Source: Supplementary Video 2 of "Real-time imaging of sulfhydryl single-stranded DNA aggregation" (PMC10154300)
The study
The authors use in situ liquid-phase transmission electron microscopy (TEM) to film synthetic single-stranded DNA in buffer and ask how sulfhydryl (-SH) groups, which can form disulfide bonds, affect its behaviour. No cells are involved.

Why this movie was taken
It shows DNA carrying an -SH group at each end (SH-ssDNA), for comparison with the same sequence without -SH, filmed separately. The text links it to a 5 μM solution in phosphate-buffered saline, held as a liquid layer of about 100 nm between two 10 nm silicon nitride windows. Single greyscale panel; no dye or label is described, and contrast comes from electron scattering, with DNA darker than the noisy background. Stated electron dose rate 60 e⁻ Å⁻² s⁻¹. Scale bar 20 nm. Playback is stated as 6 times real time, with one frame per second; how this maps onto the 378 frames of the file is unclear, and no clock is printed.

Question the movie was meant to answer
What do SH-ended DNA molecules look like in liquid, and do their shape, size, number or position change over time?

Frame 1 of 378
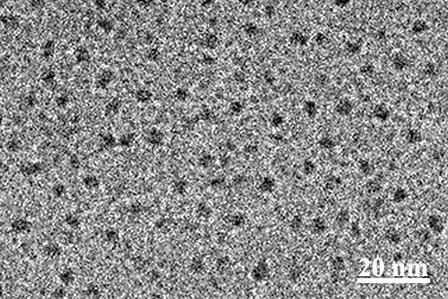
Single-stranded DNA is a flexible, negatively charged chain. With no complementary strand to stiffen it, it bends within a nanometre or so, and salt in the buffer screens its phosphates enough for it to coil up. Each strand here carries a thiol at both ends. Oxidation can join two thiols into a disulfide, either closing one strand into a loop or linking strands into dimers and chains, so the experiment asks whether these molecules stay compact, open, move or merge.

At the start the DNA appears as compact, roughly rounded particles about 3-5 nm across, with no extended threads that I can make out. That fits coiled or looped strands, but one frame cannot show whether a disulfide holds them or how many strands each particle contains. Most stand apart, commonly 8-15 nm from a neighbour; one pair lies nearly touching, which could be contact or overlap in projection.

I count roughly 60 particles, whereas 5 μM in this volume (about 125 × 83 × 100 nm) predicts about three molecules. If the particles are DNA, strands have probably concentrated on the silicon nitride windows, which would also slow them enough to image. Fainter particles may be less compact, out of focus or simply noise.

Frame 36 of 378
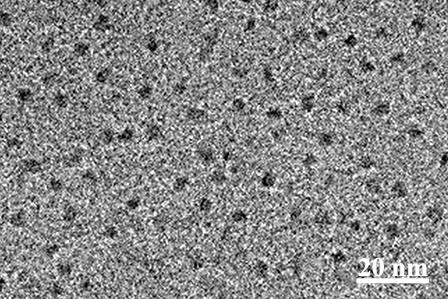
The DNA molecules are staying put, which strengthens the idea that they are held on a silicon nitride window. A free coil about 4 nm across should diffuse across this whole field in well under a millisecond, yet most particles keep the same neighbours and spacing. Nearly all have moved by the same 1-2 nm in the same direction, which is drift of the whole sample rather than DNA motion.

The strands also remain compact, still about 3-5 nm, and none visibly opens into a thread. The close pair keeps its roughly 5 nm centre-to-centre spacing with a gap showing between the two, so they look like separate neighbours, and proximity alone has not made them merge.

Individual particles darken or fade, but these changes reverse or are no larger than the noise. Tethered coils may be fluctuating in shape, but this does not show it. Persistent compactness is compatible with disulfide-closed loops, though ordinary coiling on a surface would look the same.

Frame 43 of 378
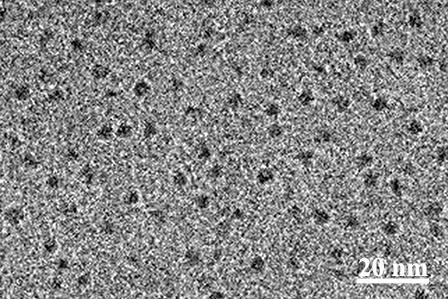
The DNA does not visibly reorganise over these seven frames. The molecules remain compact, each at its own site, and share a drift of about 1 nm while keeping their spacing. The close pair is still about 5 nm apart centre to centre, and a third neighbour about 7 nm from it comes no closer, so there is no sign of strands linking up.

Several particles fade and then darken again at the same site. A strand that had left would be unlikely to be replaced in exactly that place, so these molecules probably stay attached while their contrast fluctuates. Fixed features of the silicon nitride or salt would also persist this way, and only the control can exclude them.

The beam is a further concern. At 60 e⁻ Å⁻² s⁻¹, a few seconds already exceed the dose that damages nucleic acid in frozen samples, and radicals made in water could break strands or oxidise thiols. An unchanged outline therefore does not prove intact chemistry.

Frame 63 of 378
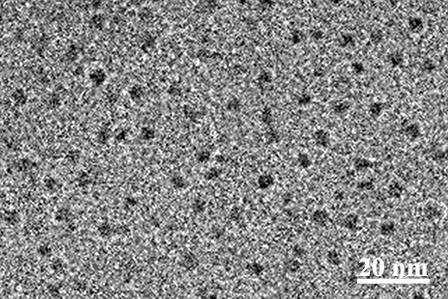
The DNA still behaves as a set of compact, separately held molecules. Over these 20 frames they share a shift of about 1 nm, and the remaining scatter between particles is under a nanometre, about as well as their centres can be judged, so no strand has clearly moved along the surface. The close pair and its third neighbour stay about 5 and 7 nm apart and never fuse. If their thiols are reactive, anchoring probably stops most ends from meeting.

One particle, faint at the start, is clearly dark by frame 46 and stays so. That outlasts the usual flicker, and could mean a tighter coil or added strand, but its outline does not clearly grow, so the faint starting frame may simply have been a low point.

In the current frame one particle looks stretched sideways and two others seem joined by faint density. Neither persists from earlier frames, so I would not read them as an opened chain or a disulfide-linked dimer.

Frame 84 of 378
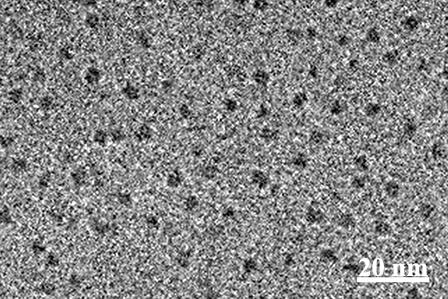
Most of the DNA stays compact and close to its site, but two strands in the upper part of the field appear to meet. Averaging neighbouring frames, which lifts the molecules out of the noise, puts their centres about 5 nm apart at first and 4 nm apart by frames 57-70; by 71-84 one body is left where there were two. Two touching coils could entangle or exchange thiols for a disulfide, but one strand could equally have faded beside the other, since the remaining one is not yet clearly darker.

Elsewhere the molecules share a drift of about 1.4 nm and keep their neighbours. The two that seemed bridged at frame 63 are separate and the stretched one is round again, which weakens any reading of a lasting link or opened chain. The close pair remains about 5 nm apart.

A three-particle cluster near the centre looks weaker in the last few frames, too briefly to call loss. A free coil rearranges in well under a millisecond, so each outline is probably a time average and brief opening would go unseen.

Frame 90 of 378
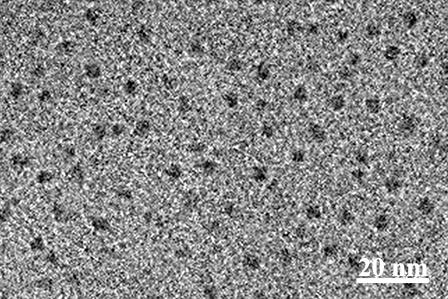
The DNA molecules remain compact near their sites, and the frame-to-frame flicker now looks like electron shot noise rather than coil motion. Of two particles roughly 10 nm apart, one is darker while the other has faded after wavering. Yet the frame-to-frame scatter in contrast at a molecule is no larger than at an empty patch of window, so a single faint or dark frame says nothing about packing, binding or loss. Only changes that last over many frames can report on the DNA.

On that test the three-particle cluster near the centre is still all present: density has returned at sites that looked faint at frame 84, although its smallest member is weak.

The close pair again shows a gap at about 5 nm, with its third neighbour still 7 nm away, so the faint density between them was no lasting link. Allowing for a shared drift of about 1.3 nm, I see no strand migrating, opening or joining another over these few frames.

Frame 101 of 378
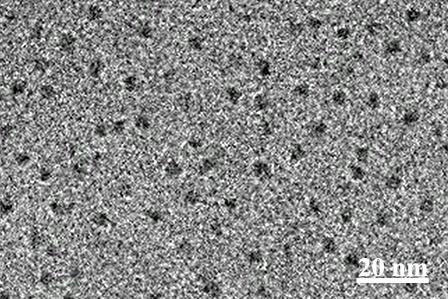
Most DNA molecules stay compact and near their sites, but a few small ones are disappearing. In the upper left, a weak molecule about 7 nm from a larger one was steady until about frame 84 and is gone by about frame 100, and the smallest member of the central cluster is fading. Both changes last over many frames, so they are more than flicker. Detachment from the window and beam damage would both remove a small, weakly scattering strand first; neither neighbour visibly gains from it.

The close pair again holds at about 5 nm, with its third neighbour about 7 nm away, apart from a shared drift of about 1 nm. In phosphate-buffered saline, charge repulsion is screened within about 1 nm, so repulsion alone is unlikely to keep these neighbours apart. Attachment to the window is more likely, although what binds a negatively charged chain to silicon nitride here is unknown.

One molecule looks stretched to 5-6 nm in this frame, but it was rounder in between, so noise may be distorting the outline; it does not show a disulfide opening or forming.

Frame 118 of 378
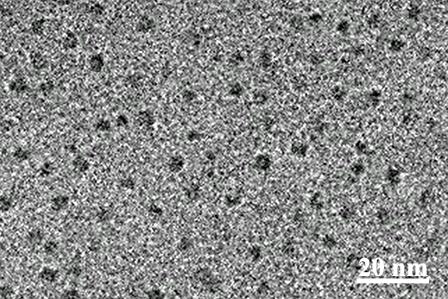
The DNA molecules remain compact, but they are held loosely rather than fixed. After removing the shared drift, each has wandered independently by about 1.2 nm since the start, and close neighbours do not move together, so the window itself is not stretching. A coil that releases and re-forms its surface contacts one by one would creep like this. In other liquid-cell work, particles near the windows also move far more slowly than in bulk and are trapped at binding sites (PMC8023318). Independent creep also argues against marks fixed in the silicon nitride.

The outline that looked stretched at frame 101 is round again, and the close pair still sits about 5 nm apart with its third neighbour about 7 nm away.

Beam damage predicts gradual, irreversible loss as dose accumulates, and modest loss is now apparent. The smallest member of the central cluster has become hard to see, and about one in ten of the molecules first present and still in view can no longer be followed. Detachment would look the same, and persistence of the rest does not show that a disulfide protects them.

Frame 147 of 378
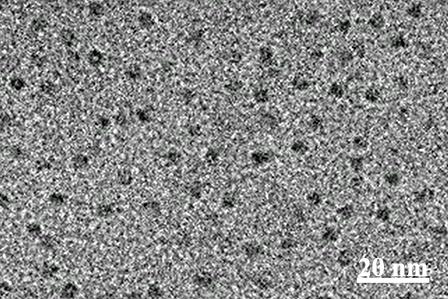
The DNA molecules keep creeping independently, typically 0.6 nm over this interval, and one near the lower edge moves furthest, by nearly 2 nm relative to its neighbours between frames 118 and 133. Faint density lies beside it at frame 133, so a chain may have swung to a new resting position or mass may have redistributed within one strand; the noise prevents a choice.

Near the upper edge, two molecules that had stood about 5-6 nm apart come into faint contact. Averaged frames put them 5.2 nm apart until about frame 126 and 4.7 nm by 140, and the left one then pales into a band joined to its partner. This could be two coils meeting or one strand fading beside another.

The close pair and its third neighbour remain about 5 and 7 nm apart, although the middle one has weakened, and they have not fused. Apart from this and about 1 nm of shared drift, I see no other contact. Nothing here shows a disulfide forming or breaking.

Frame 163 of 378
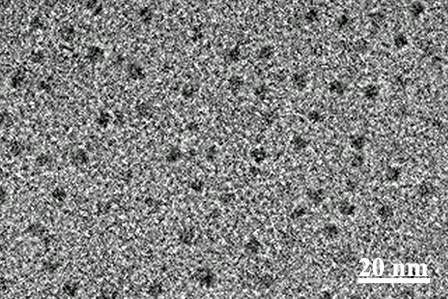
Two DNA molecules in the lower left, toward the edge, come into contact. Their centres were 7-8 nm apart at the start and about 5.3 nm apart through frames 73-144; averaged frames now show them about 5 nm apart with density closing the gap from about frame 157. Both are still distinct lobes of similar contrast, so this is an approach rather than one strand fading. Slow independent creep would eventually bring such neighbours together. Contact could let their thiols pair, although overlap of strands on opposite windows would look the same in projection.

Near the upper edge, the two molecules that were in faint contact at frame 147 are now one dark body at the right-hand site, with about a third more scattering than that molecule had before. That favours joining over simple loss of the left strand, but faint density remains on the left.

The close pair remains about 5 nm apart with both members visible, and their third neighbour, though faint in this single frame, keeps its site in the averages. Shared drift is about 1 nm, and no chain opens into a thread.

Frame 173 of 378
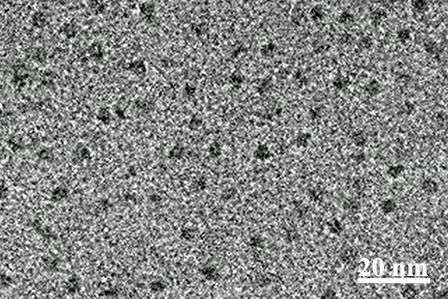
The two DNA molecules in the lower left are now joined into one elongated body. Their centres have closed from about 5 nm to 3.7 nm in averages around this interval, closer than two separate outlines allow, and density runs continuously between them. Coils in contact can interpenetrate, and end thiols brought this close could form a disulfide, but the image shows only the merged outline, and strands overlapping in projection from the two windows remain possible.

The rest stay compact with about 1 nm of shared drift. The third neighbour of the close pair shows again about 7 nm away, which fits noise rather than joining the pair, whose members stay separate at about 5 nm. Near the upper edge a single compact molecule remains where two stood earlier.

Separate outlines elsewhere do not rule out every chemical link. A disulfide is only about 0.2 nm long, and a stretched single strand between two coils would probably scatter too weakly to see here. So contact can be seen, but the bond behind it cannot.

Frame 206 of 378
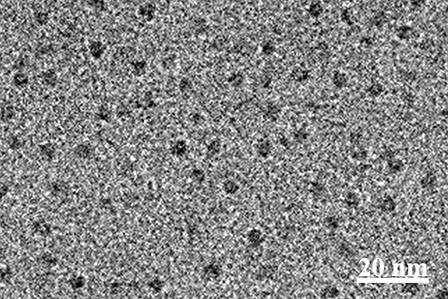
The merged DNA in the lower left is tightening. Its two lobes now lie only about 3 nm apart, and its scattering is about 1.5 times that of either molecule before contact, as expected if two coils share one site, though less than their full sum. It remains elongated, so the chains have probably not fully mixed.

One member of the close pair is fading: its scattering falls by nearly half, to a weak spot still about 5 nm from its partner. The partner neither moves nor darkens over this interval, so it has not absorbed the missing strand; detachment or beam loss is more likely.

Right of centre, a weak molecule creeps upward toward one member of a 5 nm pair, closing from about 7 nm to 5 nm. The members of the pair itself stay separate.

Near the centre one molecule stays darker from about frame 184. The gain lasts well beyond the noise, so tighter packing or slower motion of a bound strand is plausible, though added strand cannot be excluded. Shared drift is about 1 nm.

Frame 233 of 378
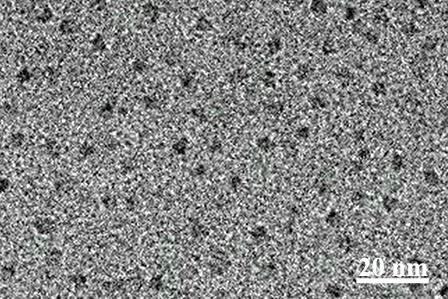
The DNA molecules continue their slow independent creep with about 1 nm of shared drift, and none opens into a thread. The merged pair in the lower left remains one elongated body with lobes about 3 nm apart; it does not come apart, as two strands touching only by chance might.

The weaker member of the close pair persists as a small spot about 5 nm away, while the other member is slightly broader and darker than around frame 200. That could be strand passing across, but each coil also fluctuates, so I would not call it transfer. Right of centre, the weak molecule below the 5 nm pair draws nearer still, to about 4 nm.

The molecule just below the centre has a pale middle at frame 206, tempting to read as a disulfide-closed ring. Averaged frames across this interval show it filled, so noise in a single frame explains the pale centre better than a loop.

Right of centre, faint density between two other molecules comes and goes. The flanking pair stays about 11 nm apart, so neither moved in to absorb it; a weakly bound strand may have left, or it was noise.

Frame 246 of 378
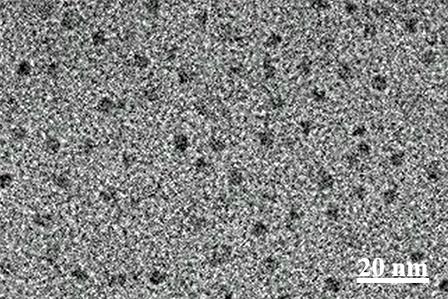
The merged DNA in the lower left has rounded up: its two lobes can no longer be separated and it reads as one compact body. An elongated body relaxing to a rounder one is what two coils mixing, or one coil settling onto another, would do; it needs no particular bond.

A second joining may be starting. To the right and below centre, two weak molecules that stood 8-9 nm apart around frame 130 now lie about 5-6 nm apart with thin density between them. Each is near the limit of detection, so this could be a strand stretched between two contacts or simply two neighbours blurring together.

The pair right of centre, about 5 nm apart, stays separate. Both members are present in the averages even where one looks faint in a single frame, so nothing suggests one particle splitting in two. The molecule just below the centre looks broader and paler now than at frame 233, yet it is filled when frames are averaged, so noise could produce that change. Shared drift is about 1 nm.

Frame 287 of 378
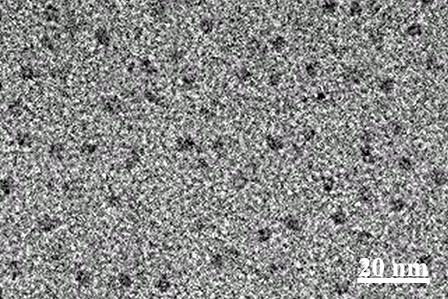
Two weak DNA molecules to the right and below the centre join. They make an elongated body about 4 nm long by frames 249-262 and one compact, darker body by 265-287. The gain at that site is therefore not one bound coil packing more tightly but probably two strands sharing a site, although a disulfide between them cannot be seen.

The close pair also stops being a pair. Its weaker member, about 4 nm from the other with faint density between them around frames 253-266, can no longer be made out by about 277, and the remaining molecule is broad and irregular. It may have taken in its neighbour; loss beside a loosening coil is equally possible.

Right of centre, the 5 nm pair dims at both sites around frames 263-276 and recovers. The weak molecule that had crept up to it is no longer visible, perhaps absorbed.

The molecule just below the centre loosens: it is broader and paler, with a weak middle by the end. This lasts over many frames, so it is a real change of outline. An opening coil, a loop or gradual loss would fit. Shared drift is about 1.7 nm.

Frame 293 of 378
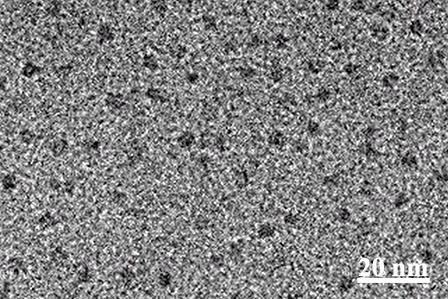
The DNA molecules hardly move in these six frames apart from about 1 nm of shared drift, and no strand clearly opens, travels or joins another. The body that formed from two weak molecules stays single and compact, which supports a lasting contact.

The molecule just below the centre keeps a faint curved edge around a pale middle, and averaged frames show the same shape from about 281 onward, so it is not a single-frame accident. A loop would look like this, but so would a coil spreading on the window or losing mass from its core; its total contrast is already well below that at the start.

Right of centre, between the pair about 11 nm apart, a weaker spot returns at 290-291, about 7 nm from one flank, then fades in single frames. Recurrence near the same place weakens my suggestion at frame 233 that a strand had left; a loosely held, weakly scattering strand is likely. Other molecules that dip for a few frames here vary no more than empty window does, so those dips carry no biology.

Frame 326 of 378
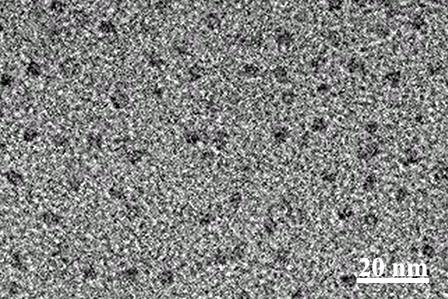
A DNA body formed by joining now loosens. The two-strand body below and right of the centre is compact until about frame 310, then becomes an irregular outline 5-6 nm across with a weak middle by 313-326. Strands that had only touched could spread apart again, and beam damage could also cut them; either would open the outline without a disulfide breaking. The merged body in the lower left, by contrast, stays single and compact.

One molecule in the upper left changes shape in single frames, elongated to about 6 nm at 309, rounder at 315 and ring-like at 321. A disulfide-closed loop could look like this, but so could an open coil rearranging, defocus or noise. The changing outline argues against a fixed ring.

Right of centre, both members of the 5 nm pair are distinct from 291 onward, and the lower one is about a third stronger than before the weak neighbour vanished, which makes absorption of that strand somewhat more plausible. The molecule just below the centre does not recover, making loss more plausible. Shared drift is about 1-1.5 nm.

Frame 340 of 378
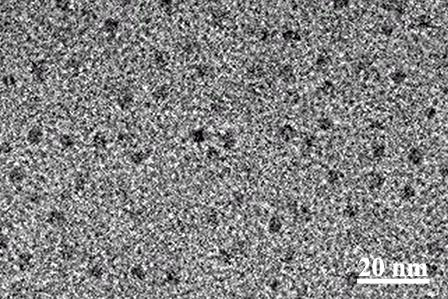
The DNA molecules remain compact and anchored, sharing about 1.5-2 nm of drift, but one in the three-particle cluster near the centre becomes denser. It is diffuse until about frame 331, among the darkest in the field by 333, and stays so through 340. Its outline does not clearly grow, and a neighbour about 8 nm away stays separate, so it has not absorbed that strand. Tighter packing or slower motion of the bound chain could explain the gain, though a strand or salt arriving from solution cannot be excluded.

The ring-like molecule in the upper left is a filled, compact spot by 333-335 and diffuse by 340, further weakening the reading of a fixed disulfide-closed loop. Right of centre, the weak spot between the 11 nm pair returns around 335 and remains visible at 340, about 7 nm from either flank. This repeated return makes a loosely held strand more plausible than noise alone, but gives no sign of joining.

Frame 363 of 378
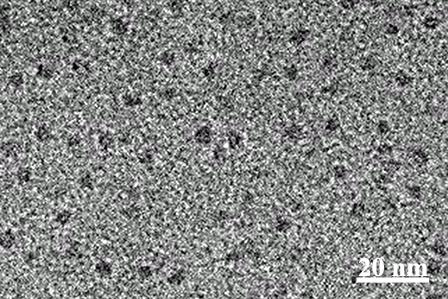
The DNA molecules remain compact and anchored, sharing about 1-2 nm of drift, but the dense one in the central cluster loosens. It is a tight dark spot at frames 340-344, then rounder and broader, about 5 nm, from roughly 351-355, and paler by 363. Its two neighbours are both visible, still about 6-7 and 8-9 nm away, so it did not broaden by absorbing either. A bound coil relaxing on its anchor would explain this, though defocus or noise could contribute. The dense state of the last note was therefore temporary.

Toward the left edge, a diffuse molecule darkens by 348, shows a pale middle at 355, fills in by 359 and is smaller at 363. Such quick changes again argue against a fixed ring.

A lower molecule right of centre nearly vanishes at 344 but returns at its site from 348, so it had probably not detached. The weak spot between the 11 nm pair is again hard to see, while its flanks keep their spacing. Nothing shows strands joining.

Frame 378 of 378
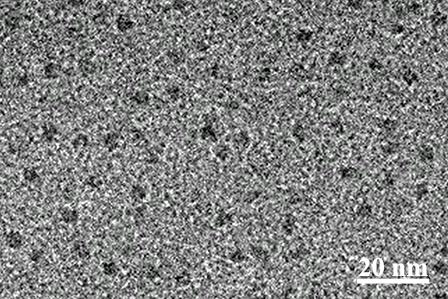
The DNA molecules end the movie compact but not where they began. With shared drift removed, each has wandered independently by about 2.3 nm, and a few by 4-5 nm, a full particle width. The displacement grows steadily with time like a random walk, far slower than free diffusion, so the coils are held loosely on a surface rather than fixed. Neighbours show no general tendency to approach, so contacts are probably chance meetings.

The merged pair in the lower left is still one body at the end, about 200 frames after contact. In the central cluster, the broad molecule is smaller and irregular by 378, with its neighbours still about 7 and 9-10 nm away, so it has neither lost nor gained a partner.

Loss is also real. About a quarter of the molecules that stayed in view can no longer be followed, and those that remain are about a fifth paler while empty window is unchanged. Density below the central cluster belongs to another molecule that drift carried there; the one formerly just below the centre is down to about 40% of its starting contrast. Detachment, beam damage and slow defocus could all contribute, and no outline reports a disulfide.

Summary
Single-stranded DNA is a flexible, charged chain that coils when salt screens its phosphates. Its two end thiols could oxidise to disulfides, closing one strand into a loop or linking several; thiol-ended strands do dimerise this way under oxidising conditions (PMC11848822). I give times as frames because the real-time mapping is unclear.

From frame 1 the DNA appears as about 60 compact particles, 3-5 nm across, probably held on a silicon nitride window. They drift together by about 13 nm in all, and beneath that drift each creeps independently, about 2.3 nm by the end and up to 4-5 nm. Creep brings some neighbours together. In the lower left two molecules close from 7-8 nm to 5 nm, touch near frame 157, form one elongated body by about 173 and round up by about 240, staying single to the end. Less certain joinings occur in the upper field (57-84), near the upper edge (136-165) and below right of centre (233-287, loosening after 310).

Other molecules simply vanish. About a quarter of those staying in view are lost or joined, and the rest become paler. The close pair, 5 nm apart for over 200 frames, ends as one broad molecule after its weaker member fades by about 277.

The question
The movie answers it largely. SH-ended DNA appears as small, roughly round, mostly separate particles. Typical size barely changes: width at half contrast goes from about 2.7 to 2.8-3.0 nm while peak contrast falls by about a fifth. Number falls through loss and a few mergers. Positions change by slow independent creep. Brief changes of outline in single frames are mostly noise, though some coils loosen over tens of frames.

The strand without -SH, filmed separately, shows only fewer, smaller dark spots that do not persist from frame to frame, so long-lived 3-5 nm particles are specific to this sample. That fits thiols promoting assembly or attachment. The frames still cannot show how many strands each particle contains or whether a disulfide holds it.

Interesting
1. Particles outnumber the roughly three molecules expected in this volume by about twentyfold, and the control lacks them. Strands may accumulate on the windows through their thiols, or assemble into larger clusters that scatter enough to see. I am fairly sure of the excess, less of its cause. Thiol-blocked DNA and a concentration series would test it.

2. The particles creep like slow random walkers, and neighbours show no pull toward each other. Merging may therefore be chance contact followed by sticking. I am confident of the creep and fairly confident of the lower-left merger; overlap of strands on opposite windows is the main alternative. Tilted views, or reducing agent to remove disulfides, would test it.

3. A few outlines loosen or turn pale in the middle for tens of frames, most clearly the molecule just below the centre (about 271-306) before it nearly vanishes. They could be loops, spreading coils, beam damage or defocus. My confidence in loops is low. A purified loop, a focus series and gels at several doses would separate these.

